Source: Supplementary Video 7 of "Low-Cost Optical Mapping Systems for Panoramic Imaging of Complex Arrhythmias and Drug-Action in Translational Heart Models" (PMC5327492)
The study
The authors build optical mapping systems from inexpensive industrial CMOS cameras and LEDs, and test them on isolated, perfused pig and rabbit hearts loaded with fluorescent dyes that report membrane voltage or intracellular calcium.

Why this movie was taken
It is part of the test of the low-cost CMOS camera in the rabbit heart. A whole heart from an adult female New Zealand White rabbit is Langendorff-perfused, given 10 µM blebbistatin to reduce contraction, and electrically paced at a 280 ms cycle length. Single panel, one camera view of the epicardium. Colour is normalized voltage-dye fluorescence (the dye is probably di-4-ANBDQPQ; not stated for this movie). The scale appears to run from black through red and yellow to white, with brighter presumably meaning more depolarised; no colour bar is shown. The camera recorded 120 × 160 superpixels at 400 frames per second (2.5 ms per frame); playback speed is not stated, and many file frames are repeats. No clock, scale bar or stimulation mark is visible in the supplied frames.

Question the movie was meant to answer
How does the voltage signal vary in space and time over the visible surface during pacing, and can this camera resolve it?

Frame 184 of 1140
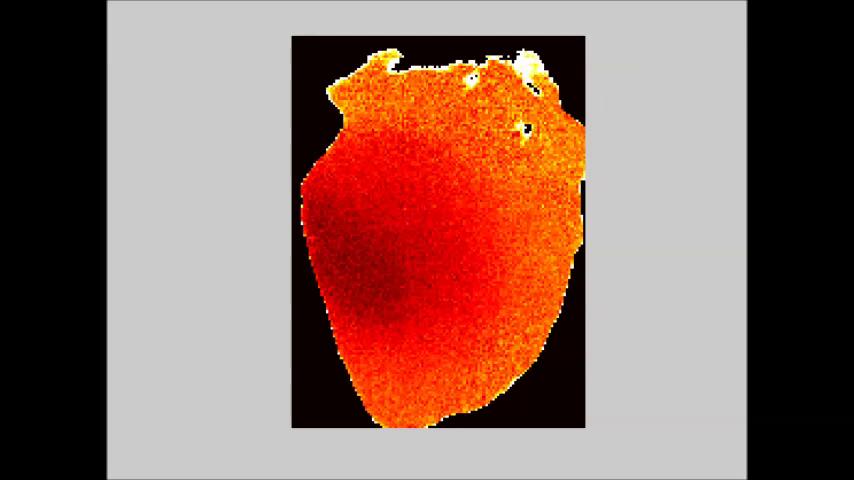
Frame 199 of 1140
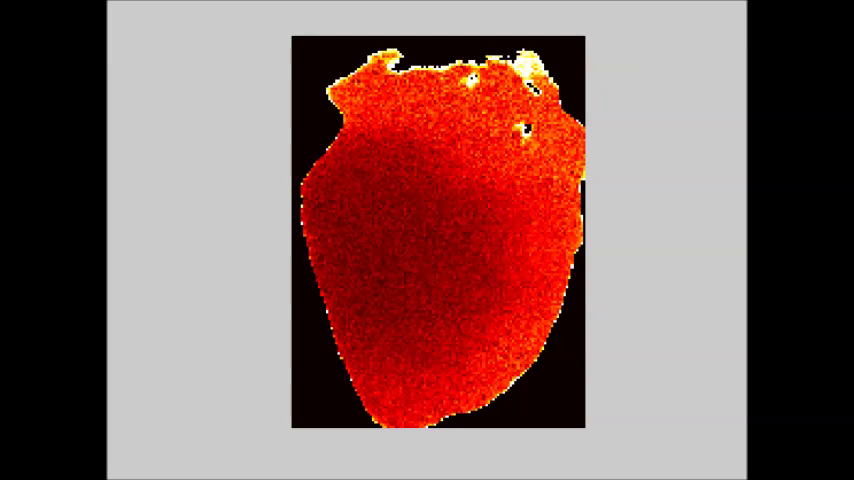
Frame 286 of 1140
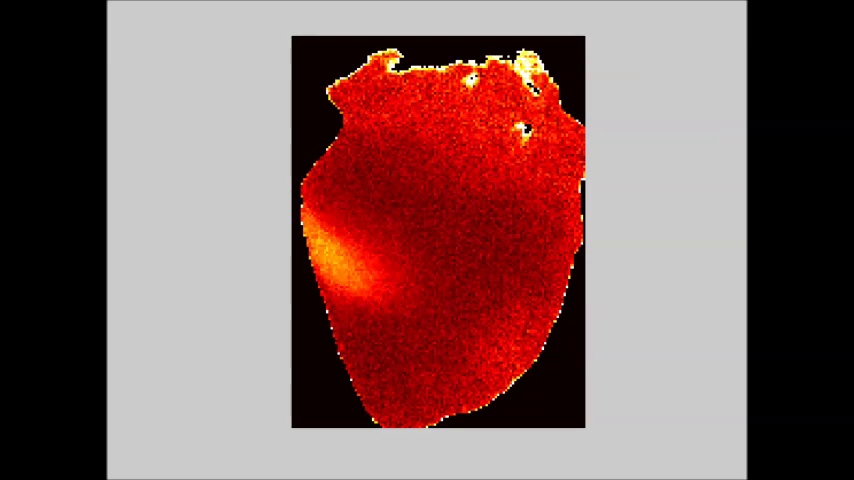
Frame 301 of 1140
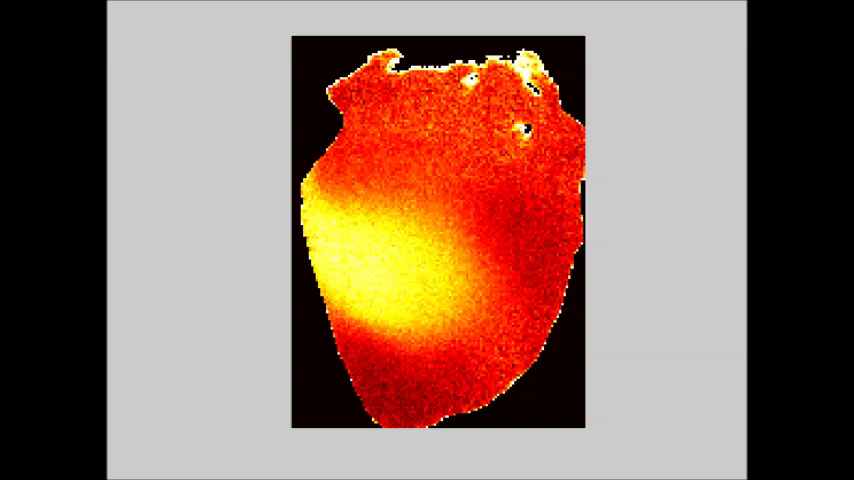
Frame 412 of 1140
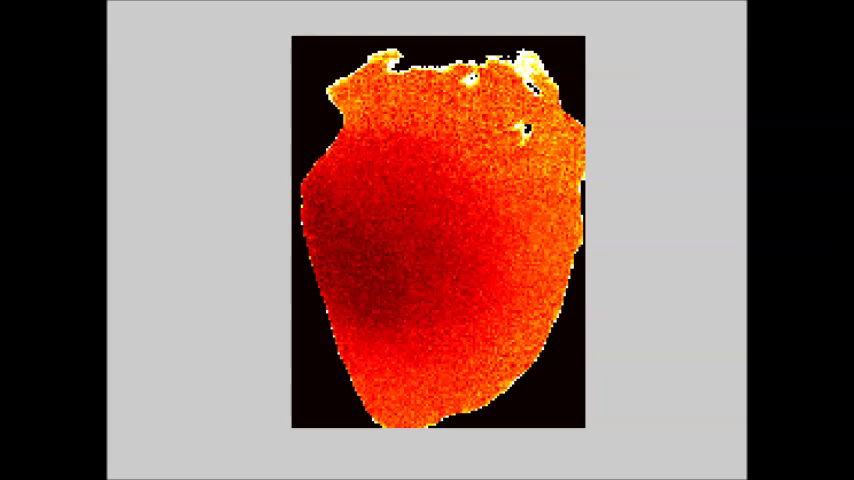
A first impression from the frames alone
Basal tissue fires a separate, ordered action potential late in every ventricular beat. Seen: the basal corner stays only partly raised while the ventricle is on its plateau (98, 130, 325, 358, 553, 585, 1008, 1040), is bright while the ventricle recovers (163, 390, 618, 845), then fades (184, 412, 640, 859, 1087). The far rim also brightens late. According to the notes, the middle and far base rise about 95 ms after the ventricular onset and the opposite corner about 117 ms, and the corner delay repeats over five beats to about one camera frame (assuming doubled frames). Known: retrograde conduction through the AV node reaches the low, middle atria before the appendages. Inference: ventricular pacing drives the atria one-to-one. A middle-to-rims order fits this better than a sinus beat entering from one side. The alternative is the reverse coupling: an atrial beat conducts down with a delay of about 163 ms and triggers the next ventricular beat. The focal marginal onset argues against that, but the movie alone cannot exclude it.

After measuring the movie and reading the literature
Paced ventricles probably drive the atria backwards
In one rabbit heart paced on the ventricle, the dim tissue at the top, probably the atria, fired its own short action potential about 100 to 120 ms later in five of five beats, starting mid-base and spreading to both sides, as expected if each impulse travels backwards from ventricle to atria.

No AV block, pacing-rate change or atrial electrogram is available for this rabbit, so the direction and route of conduction are inferred from timing and geometry. 

The heart is stimulated on the ventricle, yet its base shows a second, later event in five of five beats, in one heart. Most basal traces rise twice. The first, partial step rises with the ventricle and is best read as ventricular light in dim tissue, enlarged by normalisation (inference). The second is a separate upstroke arriving while the measured ventricular regions repolarise. It is weak at mid-base and absent in tissue just above the ventricular border. 

I fitted the early part of each basal trace with ventricular traces and subtracted the fit. Ventricular tissue stayed near zero, while the base kept a brief wave shaped like an action potential. It appears mid-base at about 92 ms, at the far right at about 101 ms and at the left corner at 112 ms after a ventricular reference. Corner timing varies by under half a millisecond; other regions vary by 2-3 ms. Two stored frames make one camera frame, because only then is the period 281 ms. 

The reading that ventricular pacing drives the atria is supported. The reverse, atrial beats driving the ventricle, is unlikely because the ventricular wave starts where the source figure marks the electrode. Chance sinus rhythm is unlikely given the locking, but the record lasts only 1.4 s. 

The other movies help partly. In rabbit fibrillation the corner fires six discrete beats, 207 to 310 ms apart, while the ventricle cycles at about 120 ms; other basal regions precede it in six of six. This shows the basal signal is no copy of the ventricle. It does not show retrograde conduction there: I found no fixed lag, and the count of ventricular waves per atrial interval ran 2, 2, 2, 3, 1. In the pig at 400 ms the atria follow in five of five beats, 188 to 230 ms late. At 250 ms they do not follow 1:1; two atrial beats lag by about 208 and 257 ms and no third is seen. That resembles Wenckebach block but is too short to establish it. 

In the parts I read, the paper does not mention this. Figure 9, the only rabbit figure, plots ventricular points, and the pig sequence ends before the atria fire. The nearest paper opened measures the opposite direction in rabbit, about 100 ms at 300 ms pacing. Retrograde conduction is textbook physiology, so what remains is one unreported optical example. The tissue's identity as atrium and the AV-junction route remain untested; an accessory pathway is not excluded.

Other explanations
1) Atria drive the ventricle (AV delay about 168 ms): about 1%. Ventricular activation starts at the marked electrode, at the pacing period. 
2) Independent sinus or junctional rhythm by chance near 281 ms: about 4%. For it: only 1.4 s recorded, and in VF the atrial beats show no fixed lag to the ventricle, so an independent atrial or junctional focus with the same spread is possible there. Against: corner lag changes by under 0.5 ms over five paced beats and VF intervals are irregular. 
3) Scattered ventricular light plus per-pixel normalisation: explains the first partial step, not the second, which comes while all measured ventricular regions fall; about 1%. 
4) Motion: about 2%. No motion tracking was possible on normalised frames. Against: no comparable residual in the ventricle, ordered spread, sharp corner rise, monophasic shape, discrete beats during VF. 
5) Late ventricular outflow tissue: about 2%. Against: adjacent ventricular base activates at about 15-20 ms, and the corner beats separately from the ventricle in VF. 
6) Accessory pathway instead of AV node: about 5%, within the ventricle-to-atrium reading; not excluded.

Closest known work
Nearest opened: PMC4070392 (keyword passages): Langendorff rabbit hearts, optical, antegrade direction; earliest ventricular activation 100.5 ms at 300 ms pacing, longer delay and 2:1 block at shorter cycles. Same organ and similar delay; opposite direction. What is left as new is only an optical example of the ventricle-to-atrium direction in one rabbit heart, with a visible spread over the base. 
PMC5327492 (source, opened): same movie, atrial response visible but not reported in what I read. 
PMC10154624 (opened, keyword search only): rabbit optical mapping of AV-node and Purkinje delays; no match for 'retrograde' or 'ventricular pacing'. 
PMC11427115 (opened, keyword search only): chick AV junction; no match for my retrograde terms. 
Not opened: PMC7252768 (abstract), VA conduction tested by ventricular pacing in patients; PMC3063617 (excerpt), human stimulus-to-atrium 158 ms with nodal response. 
Retrograde VA conduction is established textbook physiology.

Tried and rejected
Raw maximum-slope timing scattered at mid-base (92.0-100.8 ms) and failed in the AV band, so the ventricular fit was subtracted. The first mapping script failed on an axis error and was rerun. The fit itself is poor around the pacing site and at the apex edge (pre-fit SD at or above 0.02), which does not affect the base. Pale pig frames first suggested AV dissociation at 400 ms; traces showed 1:1. A fixed VF lag from any ventricular site to the atrial beats was sought and not found. VF block timings below about y=70 at the left base follow ventricular waves (-32 to -48 ms) and were discarded.

